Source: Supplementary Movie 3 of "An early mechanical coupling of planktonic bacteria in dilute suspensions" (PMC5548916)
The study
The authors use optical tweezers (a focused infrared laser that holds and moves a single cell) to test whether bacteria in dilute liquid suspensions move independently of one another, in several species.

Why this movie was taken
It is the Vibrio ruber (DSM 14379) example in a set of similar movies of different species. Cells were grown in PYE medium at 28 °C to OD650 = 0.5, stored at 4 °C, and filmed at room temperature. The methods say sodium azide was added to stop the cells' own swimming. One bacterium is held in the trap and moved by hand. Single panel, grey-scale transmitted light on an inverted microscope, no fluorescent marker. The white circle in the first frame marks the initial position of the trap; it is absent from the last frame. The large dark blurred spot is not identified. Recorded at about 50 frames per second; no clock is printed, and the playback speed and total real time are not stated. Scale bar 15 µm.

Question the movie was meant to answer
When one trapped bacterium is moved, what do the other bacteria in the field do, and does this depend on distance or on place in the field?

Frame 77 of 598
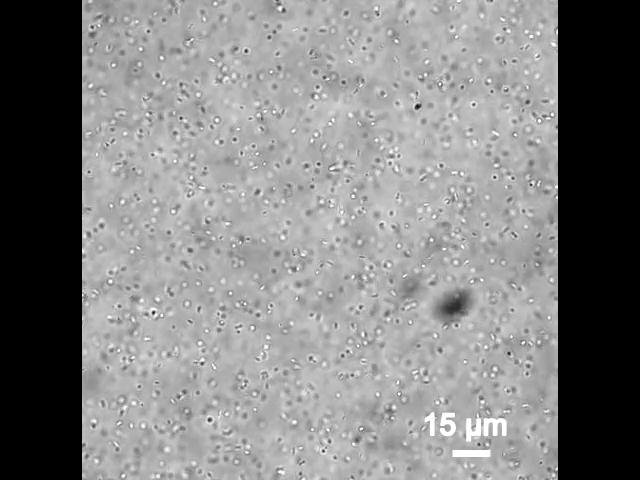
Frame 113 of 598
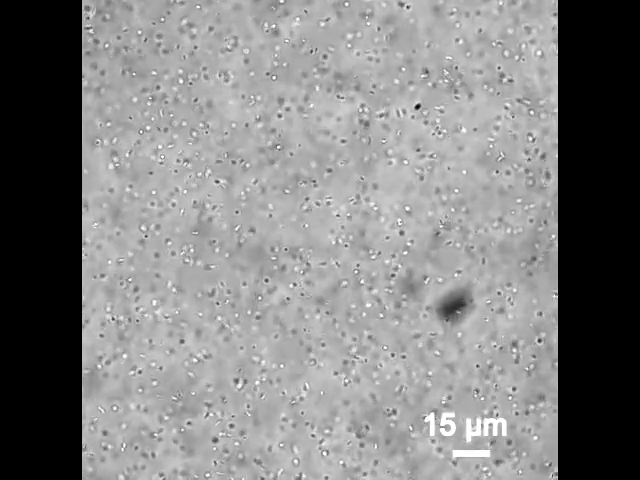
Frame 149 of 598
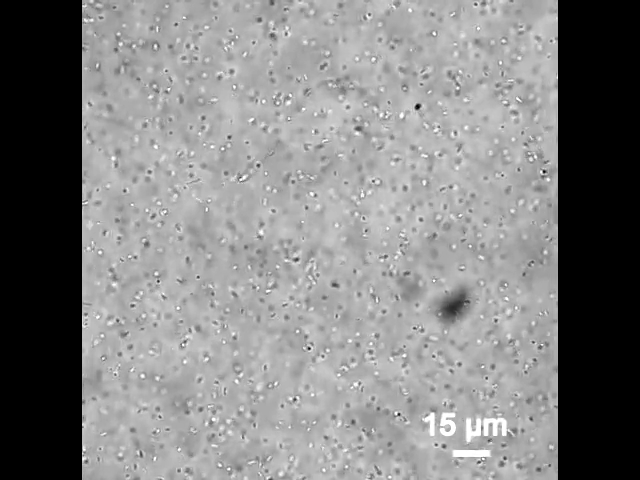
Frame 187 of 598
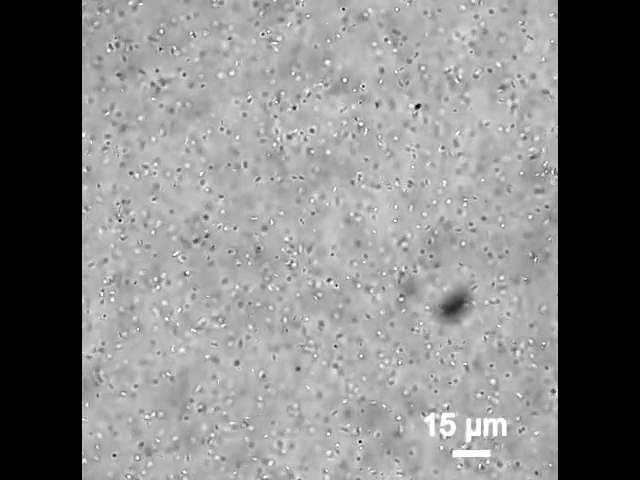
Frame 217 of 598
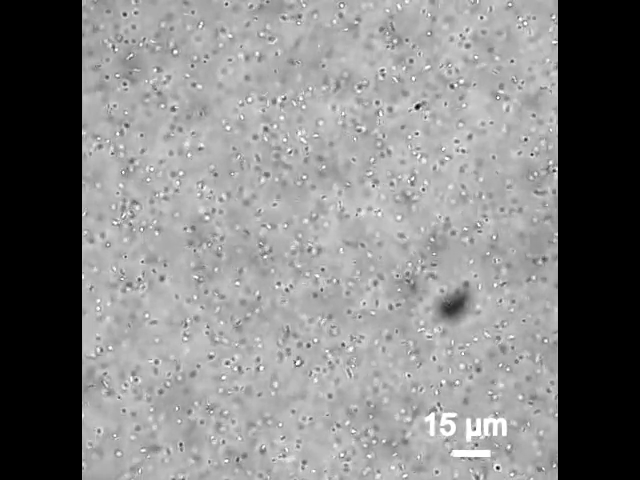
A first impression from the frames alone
The coupling has the shape of fluid drag, but is about twice as strong as one small rod should give. The notes measured neighbour speeds of about 10, 7 and 4% of the trap's speed at 10-20, 20-30 and 40-50 µm, with cells ahead or behind moving about twice as far as cells beside. Established: a point force in unbounded viscous fluid gives exactly this 2:1 ratio and a 1/r fall. Inference: these percentages need an effective drag radius of roughly 1.3-1.6 µm. A rod of 2.4 by 0.9 µm should have about 0.7 µm. Neighbours at other depths are really farther away than they look, which makes the excess larger. The trapped body is often double, which would explain part of it. The rest could be a coat of attached polymer, unseen cells in the trap, or a weak mesh. The useful question is therefore how large the excess is, since the fact that neighbours move does not by itself show linkage.

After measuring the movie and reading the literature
Neighbour motion has the shape of fluid drag
When the laser drags its Vibrio ruber catch, free cells around it move as water flow around a body about 1.6 µm in radius would move them; the excess over one small rod probably reflects several cells in the trap, but this was not tested with a verified single Vibrio cell.

Limits first. No verified single Vibrio ruber cell, bead or cell-free control was available, so the cause of the excess is untested. The nearest substitute, an E. coli cell held alone, gives an implausibly low radius.

When the trap drags its catch through V. ruber, free cells move with it. From one movie I used 7 track segments, 176 steps and 250,058 displacements. Neighbours moved 10% as far as the trap at 10-15 µm, 7-8% at 20-30 µm and 4% at 40-50 µm. The first reader's numbers are right.

Between about 15 and 60 µm the pattern is that of viscous flow around a pulled body: roughly 1/r, 1.5-2.1 times stronger in front and behind than beside, with the expected sideways component. Closer than 10 µm and beyond 60 µm it departs from the simple formula; unknown depth and walls are likely reasons, not tests. The motion occurs in the same frame as the trap's, with no later recoil, apart from a small unexplained lead. Resting cells show no caging over six frames. Faster relaxation is not excluded.

The whole-field radius is 1.5-1.75 µm, and all 7 segments (1.16-1.91) exceed the 0.7-0.8 µm of one rod. Synthetic data with no flow return zero. The excess over one rod is therefore measured.

The likeliest reason is that the catch is several cells. It covers 13.7 µm² against 6.6 µm² for neighbours and often looks paired. In E. coli, in one accretion event, the radius rose from 0.25-0.37 to 0.9-1.7 µm, depending on the fit. The first value is too low for a rod, and the later ones do not grow steadily with area. In S. aureus the two smallest of five catches gave 0.8-0.9 and the larger three 1.2-1.3 µm. Across the 7 V. ruber segments the area trend is not significant.

The paper reads these movies as a viscoelastic network. Its Methods say that several trapped bacteria extend the reach, and a referee raised 1/r hydrodynamics. Its PBS and silica controls report no long-range hydrodynamic coupling, and its B. subtilis treatments reduce coupling; my reading does not fully explain either, and I claim nothing about B. subtilis.

Conclusion: in V. ruber the drag-like shape is shown. A multi-cell load is the probable source of most of the excess (about 70%), and a polymer coat remains possible.

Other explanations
Polymer coat as main cause of the excess (about 12%): no lag, so it would look like a larger body; not separable here.
Elastic mesh as main cause (about 4%): predicts recoil, caging or loss of the 1/r pattern; none seen in V. ruber. Relaxation faster than a frame is not excluded.
Measurement bias, unknown depth or other causes of the excess (about 14%): synthetic tests show matching lowers rather than raises the radius; errors in trap position also lower the single-lag value. Unknown depth makes the true radius larger, not smaller. The low E. coli single-cell value shows that a large bias can occur at slow speed.
Stage motion or uniform drift for the V. ruber flow (under 3%): excluded by decay with distance, asymmetry, and a drift-fitted radius of 1.74.
Laser push or heating flow: not tested directly; should not follow trap velocity this closely.
Walls: stated plane at least 80 µm away; may explain the departures beyond 60 µm (inference).

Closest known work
PMC5548916, the only paper opened: same movie; reports neighbour motion, the sphere-pair equations, the two-to-one direction effect and the effect of several trapped cells. It attributes the coupling to a polymer network. Left as new: the measured V. ruber displacement field, its fitted drag radius and the frame-resolved lag test. Its Peer Review File (opened in part) already raises 1/r hydrodynamics for B. subtilis pairs. PMC9440072 and PMC12388072 were seen only as search listings. Three searches found no reanalysis of these movies. Drag flow around a pulled body is established knowledge.

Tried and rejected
First detector locked on a static particle and frame edges. Parked and very fast stretches were mis-tracked and excluded. Generic tracking failed in E. coli and S. aureus; replaced by hand anchors and a band-limited tracker, S. aureus steps then chosen by eye, which is a selection risk. Before that selection S. aureus gave 0.70±0.48, 0.76±0.10, 1.01±0.18 and 1.09±0.20. Flow-only trap location was rough and failed in low-signal frames. E. coli drift: with drift fitted, 52-82 gives 0.25, 0.29 and 0.37 for three distance ranges; allowing an intercept gives 0.09-0.68; later stretches fall to 0.89-1.12 in the 8-50 µm drift fit. My first version called the single-cell E. coli result a natural experiment and omitted those lower values; it is downgraded here.

